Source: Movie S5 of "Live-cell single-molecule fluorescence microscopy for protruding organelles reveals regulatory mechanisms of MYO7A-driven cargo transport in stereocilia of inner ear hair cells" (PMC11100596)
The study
The authors culture vestibular sensory epithelia from newborn mice, express HaloTag-fused myosins by gene gun, label them sparsely with a fluorescent ligand and image stereocilia, F-actin-based protrusions of the hair cell's apical surface, with a dual-view light-sheet microscope (diSPIM) at 37°C.

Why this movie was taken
To follow full-length mouse MYO7A carrying two missense mutations (p.R2127A, p.K2130A; RK/AA) intended to remove tail-mediated autoinhibition of the motor. Signal is JFX554 HaloTag ligand (0.3 nM), shown in inverted grey (dark = bright). One panel, a single plane every 1 s, 100 ms exposure; the clock runs 0 to 499 s. Scale bar 5 µm. Any coloured circles are the authors' marks on selected molecules.

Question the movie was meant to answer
How do individual labelled molecules behave in stereocilia over time; do they stay, vanish or change position, and if so, how?

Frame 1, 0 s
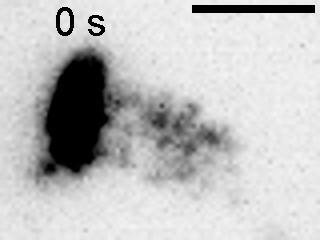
A vestibular hair cell carries a bundle of stereocilia on its apex, each a core of parallel actin filaments with barbed ends at the tip. MYO7A is a barbed-end-directed motor; in other work it is needed for normal bundles and concentrates near the upper tip-link site, where it is thought to help tension the link that gates transduction channels. Its tail can fold back and inhibit the motor. The RK/AA mutations are meant to prevent this, so the movie asks whether a released motor walks tipward, stays anchored, or binds only briefly.

At the start, mutant MYO7A is already in the bundle but very unevenly shared with the rest of the cell. The saturated oval, about 5 µm long, is probably the apical cell body, holding a large pool of labelled protein whose molecules cannot be separated. From it the bundle projects about 5 µm sideways as a fainter, patchy fan, with few clear puncta near its base and further out, and denser clusters in its middle and distal parts. The clusters probably contain several molecules or overlapping stereocilia, some out of focus. This distribution fits tipward transport or binding sites along the shafts; a single frame cannot show movement, and ligand labelling reveals only a fraction of the MYO7A.

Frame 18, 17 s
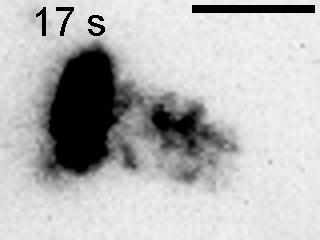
Mutant MYO7A stays concentrated in the same mid-bundle stereocilia, with no resolvable run of a molecule toward the tips. For the first 14 s the two main clusters keep their places and only flicker in strength, which fits anchoring to the shafts, slow stepping or exchange that leaves the total steady; MYO7A is a slow motor in other work, so this window is short for seeing it walk.

Between 14 and 17 s both clusters darken sharply. At the same time the cell-body edge shifts about 0.3 µm toward the bundle, the spot beside the cell body fades and a short rod, probably part of a stereocilium, sharpens near the bundle base. Such simultaneous changes suggest that the tissue or bundle shifted relative to the light sheet, rather than a burst of motor recruitment.

The sharpest punctum above the proximal cluster, noted earlier, may be a camera pixel defect, since it stays fixed like similar background dots.

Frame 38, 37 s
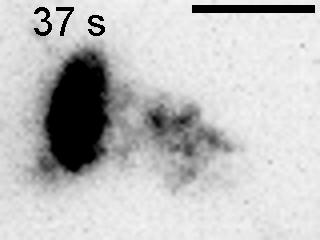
Mutant MYO7A stays held in the same mid-bundle stereocilia through this interval, and no molecule can be followed stepping toward the tips. From 17 to 34 s the two main clusters, about 1 µm apart, partly separate and then merge again without changing places. This fits molecules anchored along the shafts, or exchange that balances out; the crowding hides any individual arrivals and departures.

Between 34 and 37 s both clusters, the bundle base and the edge of the cell-body pool fade together, while cell body and bundle move back about 0.2–0.3 µm. The spot beside the cell body returns and the short rod is lost. This reverses the jump at 14–17 s, which strengthens the view that the tissue rocks in and out of the light sheet. Mass unbinding or bleaching would not shift the cell or bring back the spot. The background dots stay put, so the specimen moved, and small displacements of puncta must be judged against the bundle.

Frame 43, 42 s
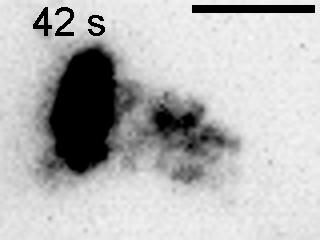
Mutant MYO7A remains in the same mid-bundle stereocilia, and the plane now recovers signal that seemed lost at 34–37 s. The two main clusters change little until 40 s, then darken strongly by 42 s, keeping their roughly 1 µm spacing and their order along the bundle. The cell body, clusters and distal end of the bundle shift together by about 0.2 µm, and the patch at the bundle base strengthens while the spot beside the cell body weakens. This repeats most of the 14–17 s jump, so the tissue has probably rocked back into the light sheet; fresh recruitment would not move the cell body too.

The return also argues that the earlier fading was not mass release or bleaching: the stereocilia kept most of their MYO7A while out of focus. That fits lasting attachment or balanced exchange at these sites. Single molecules still cannot be followed inside the clusters, and no tipward run relative to the bundle is resolved.

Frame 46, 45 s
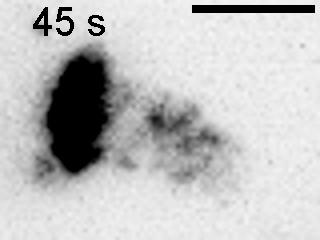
Mutant MYO7A probably stays on its mid-bundle sites while the tissue rocks out of the light sheet again. The second cluster weakens by 43 s and the proximal one holds until 44 s, then both fade sharply by 45 s. Over these 3 s the bundle shifts about 0.2 µm toward the cell, with cluster spacing still near 1 µm, and the facing edge of the cell-body pool retreats further, partly because its signal thins. This is therefore not myosin walking toward the bundle base.

The distal end fades by 44 s, when oblique lines, perhaps stereocilia, briefly show near the base. By 45 s the spot beside the cell body is sharper and the cell-body pool looks smaller, as expected if another plane is being sampled. Uneven fading also suggests some tilt, though local unbinding cannot be excluded.

The punctum above the proximal cluster stays fixed as the cluster slides beneath it, strengthening the pixel-defect reading. No molecule is resolved moving tipward relative to the bundle.

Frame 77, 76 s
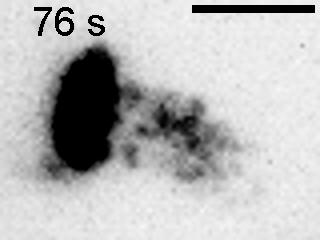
Mutant MYO7A still occupies the same mid-bundle stereocilia, and its visible amount mainly follows which plane the rocking tissue presents. The bundle dims further to about 49 s, strengthens by 60 s, weakens through 66 and 71 s, then returns strongly by 76 s, with the two main clusters still about 1 µm apart. Repeated recovery argues further against lasting mass release and fits anchored molecules or balanced exchange.

By 76 s the bundle has moved about 0.3 µm outward and the facing edge of the cell-body pool has moved the same way, so this is not tipward walking. The recovery is uneven: a patch near the bundle base sharpens by 71 s, before the clusters, and from 73 s a compact spot stands out intermittently between base and clusters, clearest at 76 s, while the second cluster resolves into several foci. Tilt or deformation probably brings different stretches of stereocilia into the sheet; new MYO7A binding at the compact spot is possible, but nothing shows it arriving. No tipward run relative to the bundle is resolved.

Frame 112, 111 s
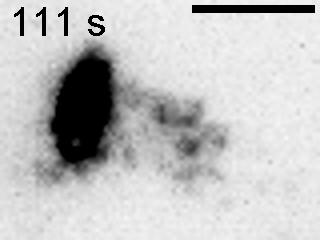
Mutant MYO7A keeps its place on the mid-bundle stereocilia, but the emphasis shifts to a third site further out. This distal cluster strengthens by 88 s, peaks near 94 s and stays prominent at 99 and 105 s while the patch at the bundle base fades. Local gain of MYO7A there is possible, but so is bundle tilt, because the two original clusters also recover at 88–94 s and no molecule is seen travelling between sites.

The compact spot seen between base and clusters at 76 s dims after 77 s but is as clear again at 83–85 s, at the same place in the bundle, and only then merges into haze. It therefore stayed attached for at least about 10 s and rocked out of focus in between, which fits MYO7A held on a stereocilium; how it finally disappears cannot be told.

By 111 s all clusters weaken, the cell-body pool shrinks, and the bundle has moved back by about 0.2 µm since 94 s. This again fits tissue rocking rather than motor stepping, although cumulative bleaching may now contribute. No tipward run relative to the bundle is resolved.

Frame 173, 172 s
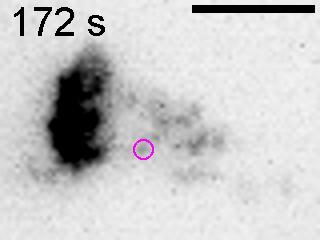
A labelled mutant MYO7A now gives the first good candidate for tipward movement. The authors mark it from 129 s, when it is hardly separable from the haze beside the cell body; by about 147 s it lies roughly 0.7–0.8 µm further out along the bundle, about 40–45 nm/s. It then holds nearly the same place to 172 s. Rocking does not explain the run, since the bundle itself shifts by less than 0.05 µm between 131 and 147 s. Slow, directed travel followed by a hold of about 25 s fits a released motor walking toward actin barbed ends and then pausing or attaching. The spot is weak but recognizable through most of the hold, dimmer near 162 s, at a site that was empty before it arrived. The start rests mainly on the authors' tracking, and one spot cannot show that the mutations caused the movement.

Most visible MYO7A still stays in the mid-bundle clusters, which strengthen around 136 s and fade markedly by 172 s. The cell-body pool becomes patchy and retracts too, so focus change, probably with bleaching, explains this better than release from stereocilia alone.

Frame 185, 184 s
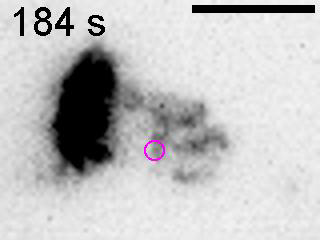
The marked mutant MYO7A probably resumes its outward travel, so the hold before 172 s looks more like a pause than a final attachment. The authors' circle moves about 0.5 µm along the bundle in 12 s, mostly by 178 s, holds until 183 s, then edges on. Tissue shift explains part of this: the bundle also moves outward, by about 0.15 µm. Relative to the bundle, perhaps 0.3–0.35 µm of advance remains, a little slower than the first run and compatible with a motor walking toward barbed ends. The uneven pace could reflect real pauses, rocking or localization error, because the spot is barely above the surrounding haze and unclear near 184 s.

The mid-bundle clusters and the base patch strengthen again as the cell-body pool refills, most of this by 174–178 s with a brief dip at 180 s. The stereocilia therefore kept much of their labelled MYO7A, and the fade at 172 s was mainly loss of focus rather than bleaching or release.

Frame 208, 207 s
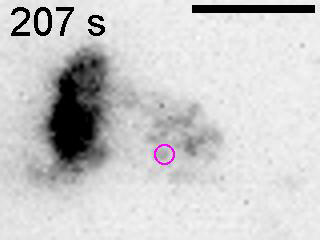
The marked mutant MYO7A takes another short outward run and then holds, staying bound to the bundle rather than detaching. Its circle advances about 0.3 µm between 184 and 187 s, roughly 100 nm/s, while the bundle does not move outward, so rocking does not explain this move. It then gains only about 0.1 µm by 207 s. The spot is clearer from 187 to 205 s than at 184 s and wanders by only about 0.05 µm within the bundle, which supports a real molecule or small group and makes the preceding step several times larger than the localization scatter. Run-and-pause behaviour fits a barbed-end-directed motor that intermittently holds its track.

Within the circle, the spot sits slightly ahead at 192 s, when the tissue shifts outward, and slightly behind at 207 s, when it shifts back, as expected if it is attached to a stereocilium.

By 207 s the spot, clusters, bundle base and cell-body pool all fade, with a roughly 0.2 µm retreat of the bundle since 203 s. This is again mainly focus loss, so the weakening spot need not mean unbinding.

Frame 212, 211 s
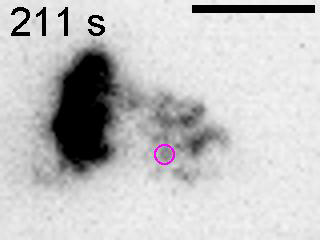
The marked mutant MYO7A appears to stay bound and paused on its stereocilium, with no new outward step. The authors' circle does not move for these 4 s. The spot inside is most distinct at 209 s and broadens into haze by 211 s, when its centre lies about 0.1 µm further out. Its return while the plane recovers supports the earlier reading that the fading at 207 s was mostly focus loss, not unbinding.

The bundle meanwhile swings outward by roughly 0.15 µm, so the spot follows it to within the localization scatter, as expected for a molecule attached to a moving stereocilium.

The distal cluster sharpens by 208 s, the upper part of the cell-body pool refills mainly at 209–210 s, and the remaining clusters strengthen by 211 s. This staggered recovery fits tissue tilting back into the sheet, not MYO7A recruitment, which would hardly refill the cell body within seconds.

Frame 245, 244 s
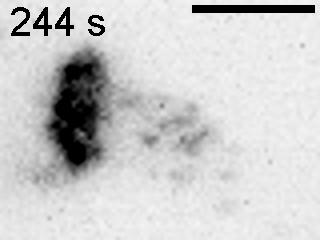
The marked mutant MYO7A does not stay for good: after holding its place since about 189 s, the spot fades within 1–2 s at 213–215 s and the authors' circle ends after 214 s. The bundle keeps its strength across this moment, and the clusters are strong again at 216–226 s and 233–238 s without the spot returning, so focus loss is an unlikely explanation. Unbinding, or bleaching of its dye, is more likely, and so abrupt a loss fits one or very few molecules. The event thus reads as a slow outward run of about 1.7 µm with pauses, ending before any tip is reached.

Most mutant MYO7A remains on its mid-bundle sites. The clusters dim at 228 s, recover by 238 s, then fade sharply by 244 s as the bundle swings back about 0.4 µm. A diffuse patch on the cell-facing side of the clusters persists through the interval. At 244 s it condenses into a compact spot that was not there a second earlier, which could be a stereocilium passing through focus or a freely moving molecule caught briefly, so it says nothing about walking.

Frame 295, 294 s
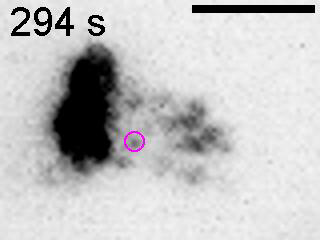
Mutant MYO7A now gives a second candidate for tipward travel. The authors mark a faint spot from 284 s, at the edge of the cell body near the bundle base, and by 294 s it lies about 0.8 µm further along the bundle and stands out clearly. The bundle shifts outward by only about 0.1 µm, leaving roughly 0.7 µm in 10 s. It can be followed every second and is uneven: a short advance to 286 s, a hold to 291 s, then about 0.5 µm in 3 s, of which the swinging tissue explains a third or more. This run-and-pause pattern resembles the first candidate and fits a released motor walking toward barbed ends, starting again near the base, so molecules may load there. The spot is very weak before 293 s, however, so a replacement by a second molecule cannot be excluded.

Most visible MYO7A keeps its mid-bundle sites. The clusters and cell-body pool wax and wane together, stronger near 272 s, weak at 280–283 and 291 s, and strong again by 294 s, again mostly focus. The compact spot of 244 s is already gone at 245 s, so it was a flicker of about one second rather than a lasting attachment.

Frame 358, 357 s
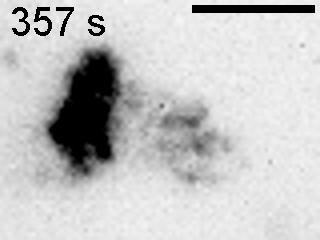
The second marked mutant MYO7A stops walking, holds its place and then vanishes. The authors' mark ends after 298 s, but the spot stays recognizable every second to 305 s, within about 0.05 µm of the same place on the bundle, and is gone at 306 s. The clusters keep their strength across that second and the spot does not come back when focus improves, so focus loss is unlikely. An abrupt loss after an 11 s hold fits one molecule whose dye bleached or which unbound; the movie cannot separate these. It adds no further tipward advance.

Most labelled MYO7A still occupies the same stereocilia. The clusters fade at 315 s, partly recover at 326 s, weaken through 336–346 s and recover slightly by 357 s, broadly with the cell-body pool. Their best moments after 305 s reach only about half the bundle signal of the first minute, so cumulative bleaching is probably substantial, with net loss from the bundle possible. The proximal cluster spreads into a streak along the bundle by 357 s, fitting MYO7A distributed along shafts, with no resolved tipward flow.

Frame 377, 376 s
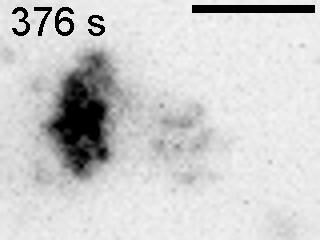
Mutant MYO7A keeps its layout in the stereocilia while less of it is visible, and no molecule is marked or can be followed toward the tips. The upper cell-body pool loses saturation within 3 s, by 360 s, while the clusters weaken only modestly, so pool and bundle do not always share the same focus. The bundle dims in steps, recovers around 369 s, and is faint by 376 s, when the whole pool turns patchy. From 373 to 376 s the bundle moves back by less than 0.1 µm. A change of plane is still the likeliest reason, because pool and clusters thin together within seconds, but the sideways movement is too small to prove it. On top of these swings, even well-focused moments are now much weaker than early in the movie, as expected from cumulative bleaching, although some net loss cannot be excluded.

By 376 s a few small foci stand out below the proximal streak as the surrounding signal thins. At least one is a fixed camera pixel defect; others may be single molecules or small groups on the shafts, but one sighting cannot show whether they are anchored or newly bound.

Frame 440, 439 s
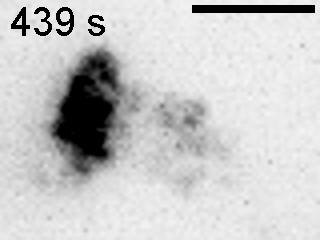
Mutant MYO7A keeps its mid-bundle sites, and no tipward run relative to the bundle is resolved. The clusters are pale at 397 s, recover at 408 s, weaken again through 418 and 428 s, then return with the base patch by 439 s. Rocking explains these swings, but not their falling ceiling: even at 439 s the bundle signal is only about a third of its early peaks. Bleaching probably accounts for most of this, so the sites themselves may still be occupied.

A small focus in the outer bundle is recognizable from 386 to about 424 s. It shifts by no more than about 0.2 µm while the tissue swings and ends where it began, which fits MYO7A attached to a moving stereocilium rather than walking. It is lost by 430 s through unbinding, bleaching or tilt.

A second focus shows briefer binding. It appears at the lower margin of the bundle near its base at 420–421 s, stays within about 0.2 µm for 6–7 s, stretches into a short streak at 427 s and is gone at 428 s while the clusters change little. A molecule that attached for a few seconds and then moved off or bleached would look like this.

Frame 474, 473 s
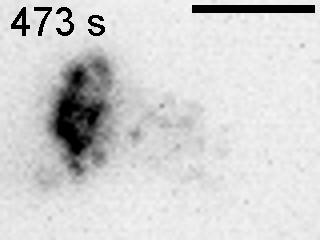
Mutant MYO7A gives a third candidate for tipward travel, again starting near the bundle base, which modestly supports loading there. The authors mark it from 453 s; the spot itself is distinct by 454 s just outside the cell body, and by 459 s it lies about 0.6 µm further along the bundle. The bundle moves outward by only about 0.1 µm, leaving roughly 0.5 µm of advance in 5 s, near 100 nm/s, faster than the average of the first candidate but like its short bursts. A diffuse patch nearer the cell at 450 s could be the same molecule earlier, but nothing links them.

The spot then stays almost still from 459 s, fitting a pause or attachment. It is unmarked after 471 s, but remains visible every second, and by 473 s it lies about 0.35 µm back. The bundle retreats by about 0.3 µm, so MYO7A rides a moving stereocilium rather than walking backward.

The clusters fade at 445 s, recover through 467 s and fade again at 473 s with the cell-body pool, again mainly rocking out of focus.

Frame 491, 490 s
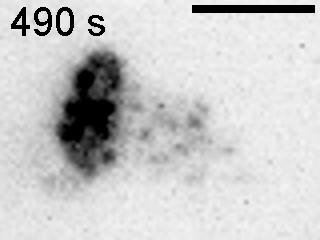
Mutant MYO7A probably stays anchored to its stereocilium after the third candidate run, instead of walking on. The compact focus near the bundle base, the molecule marked until 471 s, is recognizable every second to 490 s, though it weakens and broadens at times. It shifts outward by about 0.4 µm, a large part by 479 s, slips slightly back at 481 s and moves on by 490 s. The bundle follows nearly the same path, by about 0.3 µm, so the motor makes little or no resolvable advance along its track. The hold since 459 s now lasts about 30 s, consistent with tight binding to actin or to a membrane or link-associated partner; the movie cannot separate these.

The mid-bundle clusters recover unevenly from 473 s as discrete foci, and a distal focus sharpens by 487–490 s without visibly arriving from elsewhere. With the tissue swinging outward, refocusing explains this better than recruitment. No new tipward run is resolved.

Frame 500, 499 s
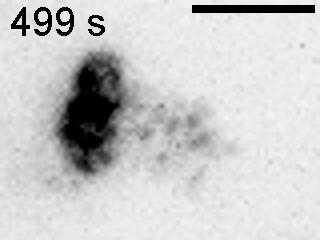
Mutant MYO7A near the bundle base appears to stay anchored to the end of the movie. The compact focus left after the third candidate run blurs at 492–493 s, is distinct again at 494 and 498 s, and ends within about 0.1 µm of its 490 s position, as does the nearby cell edge. It has been visible in every second since 459 s and has scattered by only about 0.06 µm around its place in the bundle, so the hold is now 40 s. A distal cluster strengthens by 496 s and stays, while the outermost focus fades, sharpens at 498 s and blurs again. No arrival is seen, so refocusing is likelier than recruitment.

Overall, most visible MYO7A keeps its stereociliary sites through 499 s, by lasting attachment or balanced exchange, while the signal at comparable positions of the bundle has fallen to about 30% of its early level. Three faint candidates moved tipward from near the base, in runs of about 40 to 100 nm/s separated or followed by holds of 5–40 s; two then vanished abruptly, one was still held at the end, and none was followed to a tip. This fits a released motor that walks intermittently and often holds its track, but without wild-type MYO7A here, the mutations' effect cannot be judged.

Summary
Hair-cell stereocilia are parallel actin tracks with barbed ends at their tips, and MYO7A can walk tipward along them. RK/AA MYO7A is meant to escape tail autoinhibition. From 0 s it fills a large pool, probably the apical cell body, and sits in mid-bundle clusters that keep their order through 499 s. The bundle swings by about 0.2–0.4 µm along its length, and its brightness follows this movement, so rocking through the light sheet explains most short-term fading and recovery. Beneath it, the signal at comparable bundle positions falls to about 30% from the first 100 s to the last. The companion actin movie, with the same exposure and interval, falls similarly, so bleaching probably explains most of the loss. Three faint molecules moved tipward from near the bundle base: one from 129 to 189 s, about 1.7 µm in runs and pauses, held, then lost at 214–215 s; one at 284–294 s, about 0.7 µm, held, then lost at 306 s; and one at 454–459 s, about 0.5 µm, then held for 40 s to the end.

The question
Partly answered. Labelled MYO7A does all three things. It stays: the clusters persist, though crowding cannot separate lasting attachment from exchange, and single spots hold one place to within about 0.05 µm for 11 to 40 s. It changes position: three spots advance tipward beyond the tissue shift, in runs of roughly 40 to 100 nm/s broken by pauses. It vanishes: two of these spots disappear within 1–2 s while the bundle keeps its strength, by unbinding or dye bleaching. A further focus near the lower margin of the bundle lasted only about 7 s (420–427 s). The spots are weak and their first seconds rest on the authors' circles. None reaches a tip, and wild-type protein is absent, so the mutations' effect is untested here.

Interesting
1. All three molecules were first marked near the bundle base. Motors may load there from the cell-body pool, but crowding elsewhere favours detecting them there. Low confidence. Photoactivating MYO7A in the cell body and watching its entry would test this.

2. MYO7A favours the mid-bundle over its far end (76 and 499 s). These sites could be shaft anchors, tip-link-associated sites or tips of shorter stereocilia. A companion movie, by its file order undimerised MYO7A lacking its tail, also shows clusters well out along the bundle, so tail binding to link proteins may not be needed. The distribution is fairly sure, its cause is not. Co-imaging actin with PCDH15 or Harmonin, then photobleaching the clusters, would separate these and measure exchange.

3. The bursts are faster than the roughly 8–22 nm/s reported for dimerised human MYO7A in vitro [PMC12125552], but averaged over its pauses the longest run is near 30 nm/s. A companion movie, by its file order artificially dimerised MYO7A, gives marked molecules with similar averages, about 20–30 nm/s, and similar short bursts. RK/AA may therefore walk as dimers or small teams, helped by body temperature; jumps mistaken for runs remain possible. Low confidence. Faster imaging with a bundle reference marker, calibrated spot brightness, and wild-type and motor-dead controls would help.

